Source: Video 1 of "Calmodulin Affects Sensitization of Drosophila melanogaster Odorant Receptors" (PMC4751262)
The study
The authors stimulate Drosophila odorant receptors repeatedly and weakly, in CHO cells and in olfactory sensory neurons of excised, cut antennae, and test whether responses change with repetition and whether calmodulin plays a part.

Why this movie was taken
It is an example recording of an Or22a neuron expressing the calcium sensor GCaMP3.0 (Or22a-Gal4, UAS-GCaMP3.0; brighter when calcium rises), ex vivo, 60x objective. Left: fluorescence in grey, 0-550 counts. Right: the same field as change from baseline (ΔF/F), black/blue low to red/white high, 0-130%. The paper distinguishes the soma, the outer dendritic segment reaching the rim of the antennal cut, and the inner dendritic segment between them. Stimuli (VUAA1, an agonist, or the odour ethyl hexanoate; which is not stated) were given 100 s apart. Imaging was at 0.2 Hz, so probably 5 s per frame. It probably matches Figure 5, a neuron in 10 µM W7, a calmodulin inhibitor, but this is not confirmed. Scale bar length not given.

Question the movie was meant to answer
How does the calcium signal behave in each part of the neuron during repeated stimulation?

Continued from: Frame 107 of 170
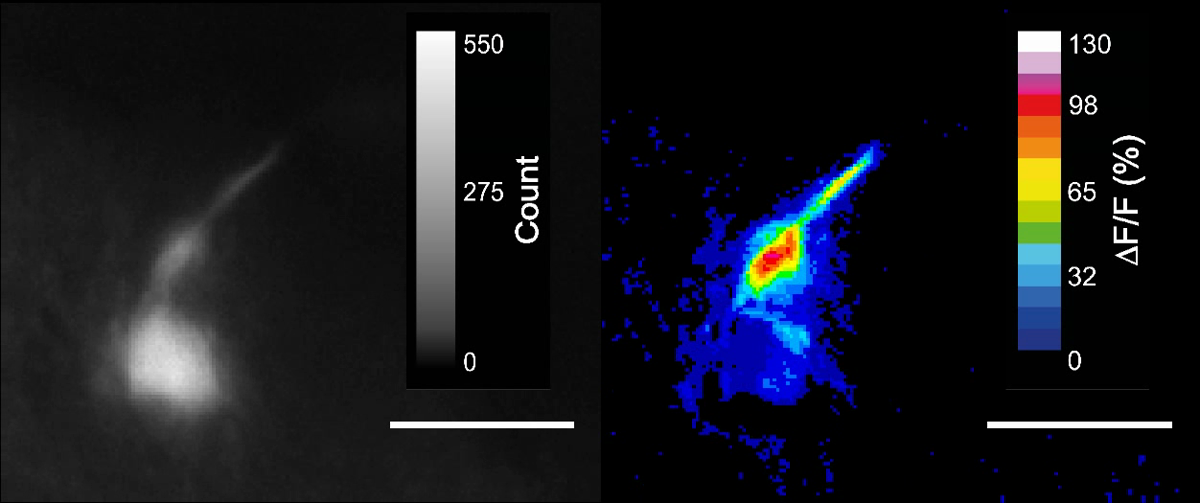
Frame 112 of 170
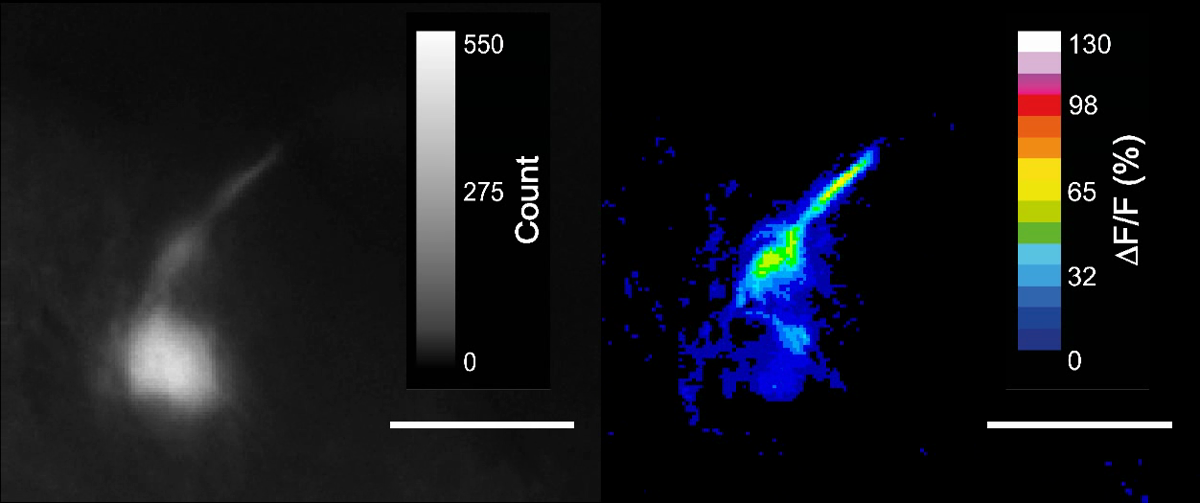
The neuron completes its largest inner-dendritic response so far and then clears it quickly, while the cilium stays loaded. Inner-dendritic GCaMP3.0 peaks one interval later at roughly 100-110% above baseline, then falls steadily to about 50-60% over the next 20 s. The mid-outer dendrite hardly leaves 55-70%. Fast removal in the inner segment therefore still works despite the larger load, so its growth across repeats probably reflects more entry or store release, not failing clearance.

The soma now gives its clearest response. Its raw light reaches about 18-20% above the level just before the response, almost equally on both sides, one interval after the inner-dendritic peak, then fades. A uniform, slightly delayed rise favours real somatic calcium, perhaps through voltage-gated channels as depolarisation spreads. ΔF/F shows more signal on one side, and on the flank, because the soma has been shifting toward that side, not because the response is confined there.

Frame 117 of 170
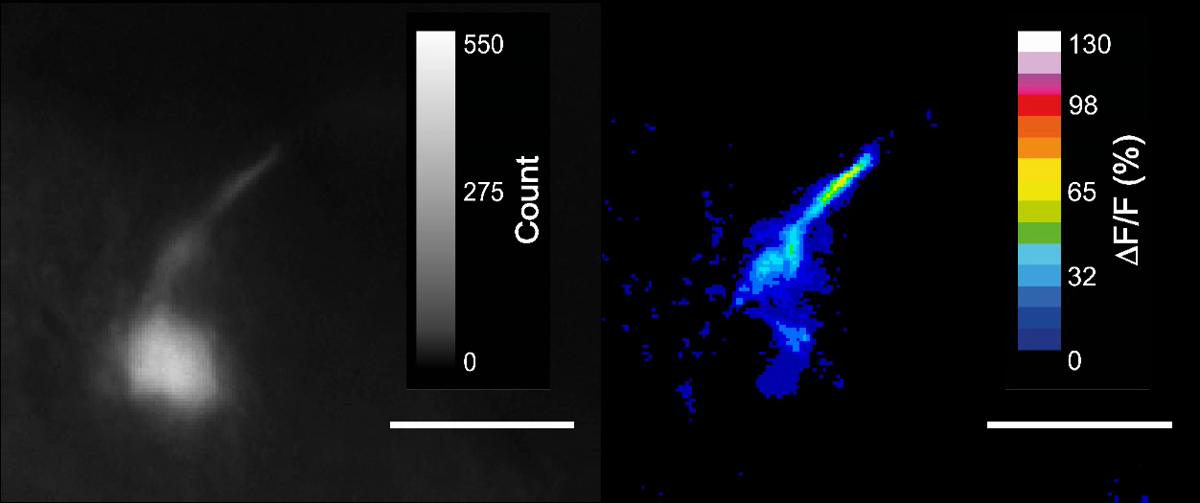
The inner dendrite keeps clearing its fifth calcium load, but ever more slowly. After losing about half its peak in the previous 20 s or so, its GCaMP3.0 signal sinks only from about 50-60% to 30-40% above baseline over the next 25 s. This slowing fits removal that weakens as calcium falls, settling toward a plateau as after the fourth response, though the sensor's own slow decay may contribute.

The last pixels near 50% lie at the end joining the outer dendrite. This does not show calcium arriving from the cilium, because the inner dendrite has gradually bent toward that edge, where the original baseline was dim. The cilium itself still holds about 55-70% midway along, and that steadiness again favours continuing entry or weak extrusion there.

The soma's total light returns close to its level before the fifth response, so the somatic response is ending too. About 10% still shows on one side and some on the flank, probably mostly from the shifted cell body.

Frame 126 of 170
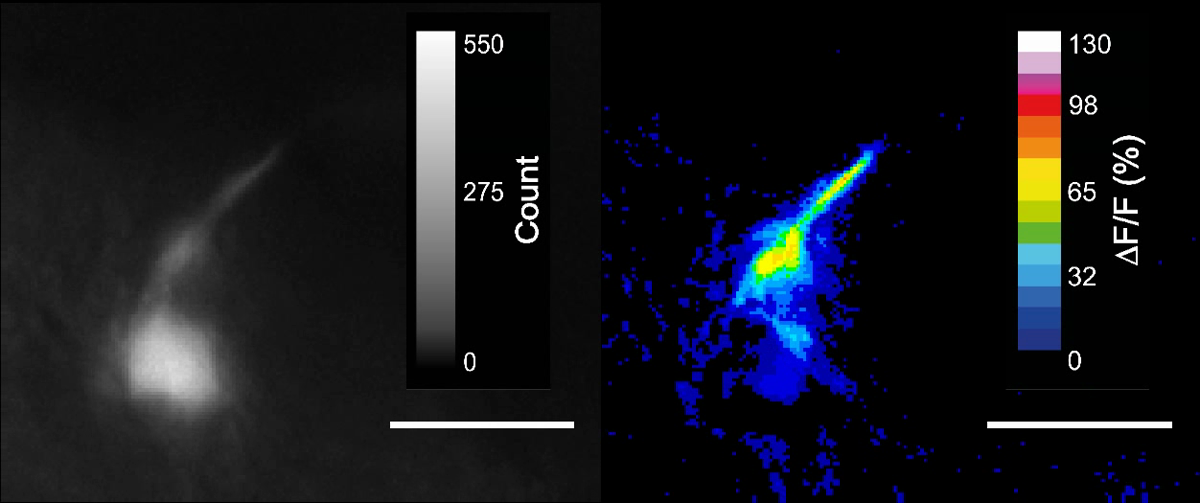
The neuron holds a raised calcium plateau, then starts a sixth response about 100 s after the fifth began, if frames are 5 s apart. Over about 40 s the inner dendrite's GCaMP3.0 signal barely drifts, near 30-35% above baseline, and the mid-outer dendrite stays near 50-65%. The inner plateau after the fourth response was only 20-30%, so it steps up with repetition. This suggests that entry and removal balance at a higher level each time, probably because channels stay partly open, though agonist build-up or baseline drift could contribute.

The outer dendrite again rises first, one interval ahead of the inner, but only by about 10 percentage points, its smallest step so far yet well above its flicker. The channels therefore still respond to the stimulus, starting close to their ceiling. Within the next interval the inner dendrite jumps to about 60-75%, highest again in its thick middle. A rise this large from so small a ciliary step supports a local voltage-gated or store source.

The soma's light rises by about 6-7% on both sides in the same interval, mostly under the display's first step, so a somatic response has begun with the inner dendrite's.

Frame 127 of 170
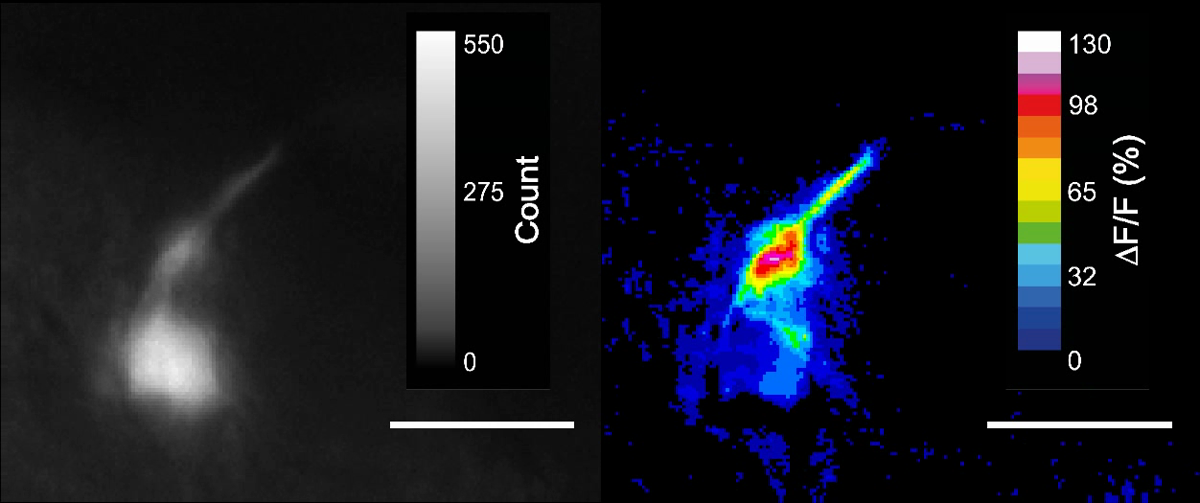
The inner dendrite drives the sixth response to its highest level yet while the cilium adds nothing more. Its GCaMP3.0 signal climbs from about 60-75% to 85-115% above baseline in its thick middle within one interval. The mid-outer dendrite stays near 50-65%, if anything slightly lower. Net calcium gain in the inner segment without any in the cilium again favours local voltage-gated entry or store release, triggered by depolarisation from the cilium.

This peak only modestly exceeds the fifth, and the response began from a higher plateau. The added calcium is therefore about the same, roughly 80%, so growth now may come mostly from the carried-over load, unless the sensor is nearing saturation.

The soma's response strengthens at the same time: its light is now about 15-18% above the level just before the response, nearly equal on both sides and far more than any glow off the cell. The higher ΔF/F on one side and its flank, about 25% and 45%, adds the lasting shift of the cell body to this real rise.

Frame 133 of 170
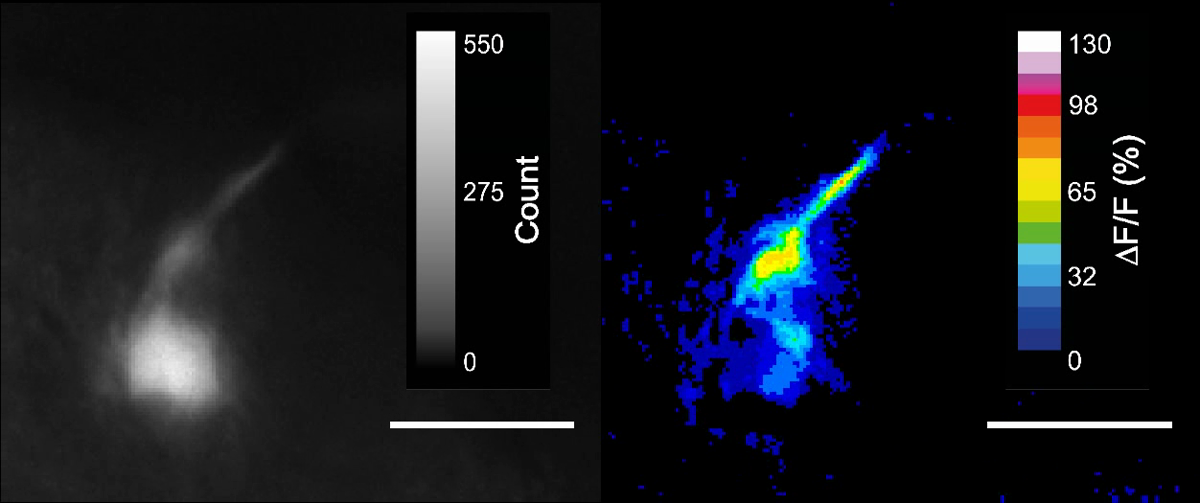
The neuron peaks in its sixth response and then clears the inner dendrite, while calcium in the cilium stays high. GCaMP3.0 in the inner dendrite's thick middle reaches about 110-120% above baseline one interval later, the highest yet. It then falls steadily to about 65-75%, with almost no drop in the last interval. The mid-outer dendrite stays near 55-70%, ending at most slightly higher. Removal in the inner segment still works, but four intervals after the peak more signal remains than at the same point in the fifth response (about 50-60%). The higher starting plateau explains some of this; slightly slower clearance or longer entry may add to it.

The soma peaks one interval after the inner dendrite, about 19-23% above its level just before the response and similar on both sides, then declines more gradually. This again favours a real, slower somatic response. The flank patch rises and falls with it, from about 50% to 40%, so calcium modulates that signal, but its high standing level still comes mainly from the soma's shift.

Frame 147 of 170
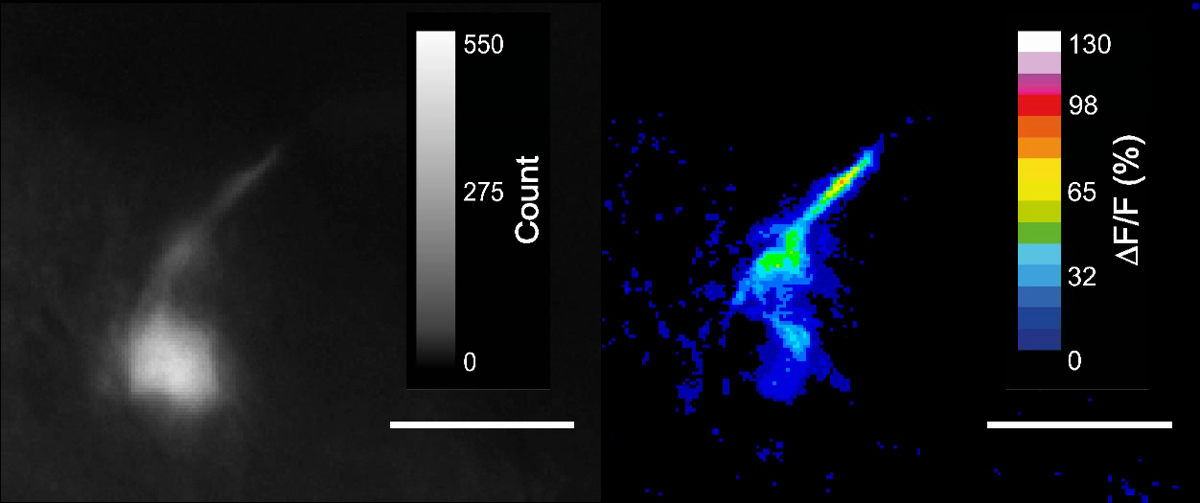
The neuron settles onto its highest calcium plateau yet. GCaMP3.0 signal in the inner dendrite falls from about 65-75% to 45-50% above baseline within some 25 s, then declines only slightly for about 45 s. The earlier plateaus were 20-30% and then 30-35%, so the balance between entry and removal keeps shifting upward, probably through lasting entry or weaker extrusion; gradual baseline drift is less likely to step with each response, and the bending of the dendrite does not account for it, since the segment's total light steps up too. Whether this calcium is supplied from the cilium or through the inner segment itself cannot be told from their levels.

The soma's brighter side falls from about 25% to 20% and holds there. Much of that is the cell's shift, but the soma's total light also stays about 12% above rest, so a small somatic load seems to persist.

The mid-outer dendrite remains near 55-75%, with a late brightening no larger than its flicker. A seventh response would now be due at 100 s spacing, but neither dendritic segment has risen.

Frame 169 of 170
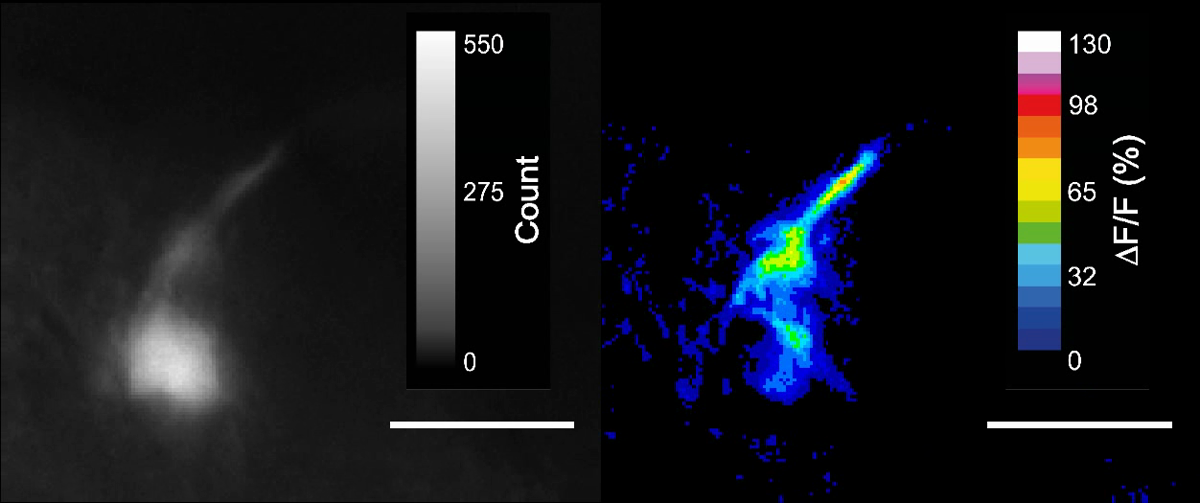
The neuron gives no seventh fast response at the expected time. Instead, a smaller, slower rise passes through all three compartments. If frames are 5 s apart, the inner dendrite's GCaMP3.0 signal eases to about 40-45% above baseline over the first 40 s, climbs to about 55-60% over the next 30 s, then levels off. The rise starts about 155 s after the sixth onset, so it does not fit the 100 s spacing; earlier inner-dendritic jumps took 5-15 s and were several times larger.

The cilium takes part: its mid-segment brightens by only a few percentage points, but beyond its flicker, and levels off first. The inner dendrite follows about 15 s later and the soma about 15-20 s after that, its total light growing from about 11% to 15% above rest. This is the same order as the evoked responses, so renewed weak entry through Or22a/Orco channels, late agonist or a spontaneous depolarisation could have produced it, relayed inward. Store leak or weakening extrusion would explain why it does not decay. Local background stays constant, so a brightness drift is unlikely, though some movement persists.

The plateau I called a balance at frame 147 was therefore only temporary. Across the movie, the inner dendrite built up most with repetition, while the cilium reached a ceiling and the soma changed least.

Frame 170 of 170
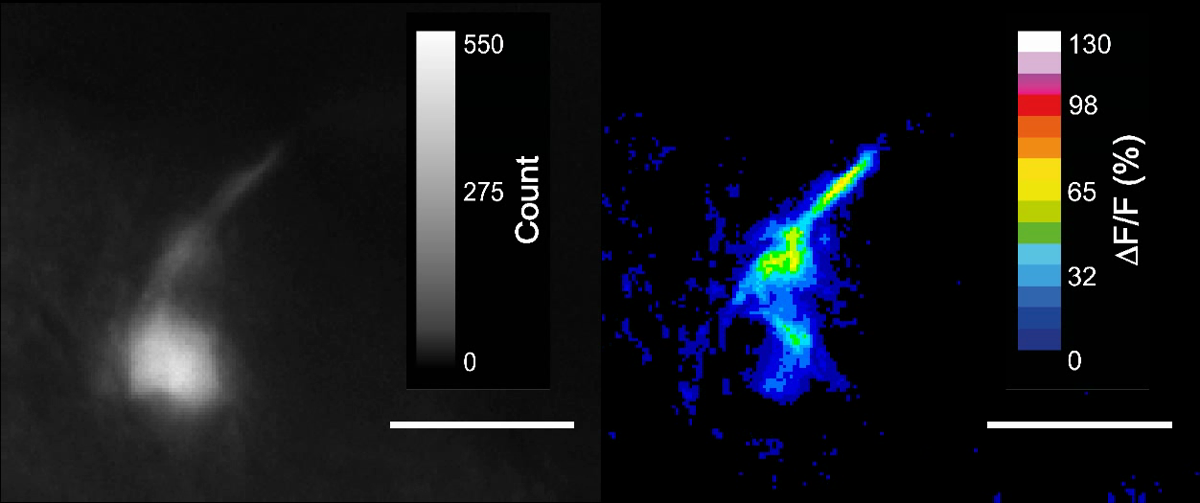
The neuron does not visibly change in this last interval, and it ends the recording still loaded with calcium. GCaMP3.0 signal stays near 55-65% above baseline in the inner dendrite and 55-75% in the mid-outer dendrite, while the soma's total light remains about 15% above rest. Differences from the previous frame are no larger than flicker. Entry and removal are therefore roughly balanced for now, but with no return toward baseline, the movie cannot show whether the load is reversible or the cell is slowly failing.

The inner dendrite's earlier peak of 110-120% shows that the sensor can report more than the cilium's roughly 70% ceiling. Background dilutes both values; with local background removed, they become about 300% in the inner dendrite and 190-200% in the cilium, so the ceiling is not only dilution. It may reflect limited net entry, although higher resting calcium in the cilium could also compress it. Repetition clearly raised inner-dendritic calcium, but without a matched recording lacking W7, this neuron alone cannot reveal calmodulin's role.

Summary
This Or22a neuron probably detects its stimulus through Or22a/Orco channels in the outer dendrite. Calcium entry and depolarisation there then seem to recruit a separate calcium source in the inner dendrite. Times assume 5 s per frame.

The cell rested for about 2 min, then gave six responses 100 s apart, starting near 120, 220, 320, 420, 520 and 620 s. Each began in the outer dendrite, with the inner dendrite following within about one frame. The outer dendrite reached about 55-70% ΔF/F by the second response and grew little afterwards, but it cleared less and less between responses. The inner dendrite's peaks rose from 20-25% in the first response and about 50% in the second to 110-120% in the sixth (about 635 s), and its plateaus rose too. The soma's responses were small, from about 8-10% in the second to 20% in the sixth, even across the cell body and peaking up to one frame after the inner dendrite.

No fast response came at 720 s. From about 775 s a slower, smaller rise passed through the cilium, inner dendrite and soma, and the cell was still loaded at 845 s. The soma and inner dendrite also shifted slowly throughout, from before the first response, so one-sided and flank signals in the soma are mostly movement.

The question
The movie answers partly. It clearly shows that the compartments behave differently. The outer dendrite responds first (frames 25-26), soon reaches a ceiling (frame 46 onward) and then stays high between responses (frames 91, 126). The inner dendrite grows most (frames 46, 67, 107, 127-133). Its rise above the preceding plateau increases from about 20% in the first response and 45% in the second to nearly 80% by the fifth, then stops growing, so later peaks partly reflect carried-over calcium. The soma changes least, most clearly in frames 112 and 127-133.

Receptor sensitization is not shown, because the outer ceiling and rising baseline hide it. Stimulus identity, stimulus timing and W7 are unconfirmed, so calmodulin's role cannot be judged from one neuron.

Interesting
1. The inner dendrite keeps gaining while the cilium gains little or nothing (frames 87, 127), although it has about twice the cilium's volume (PMC8410077). This could mean local voltage-gated entry or store release; in Or22a neurons the inner dendrite is packed with mitochondria, and opening their permeability pore raises calcium there and abolishes sensitization (PMC11241008). I am fairly confident of a local source, less so of its type. The lower signal at the junction is not good evidence, as background dilutes it. Test with faster imaging while blocking calcium channels, ryanodine/IP3 receptors or mitochondrial calcium exchange.

2. The cilium stays near 50-70% between later responses (frames 107-147), while the inner dendrite still clears quickly. Channels may stay open, or ciliary extrusion may be weak: the main exchanger, CALX, sits mostly in outer dendrites and is inhibited by high calcium (PMC6038709). I am fairly sure that calcium persists, since the local background is constant and sideways movement does not explain it. Test by removing external calcium or blocking Orco during the plateau, and compare with and without W7.

3. Late calcium rises without an expected stimulus, first levelling off in the cilium, then in the inner dendrite and soma (frames 156-165), and does not decay. This could be late agonist, a spontaneous depolarisation, store leak or early damage. My confidence in the rise is moderate and in its cause low. The soma changes shape but does not swell or blur. Test with unstimulated cells, a calcium-insensitive second fluorophore, a viability dye and prolonged washout.

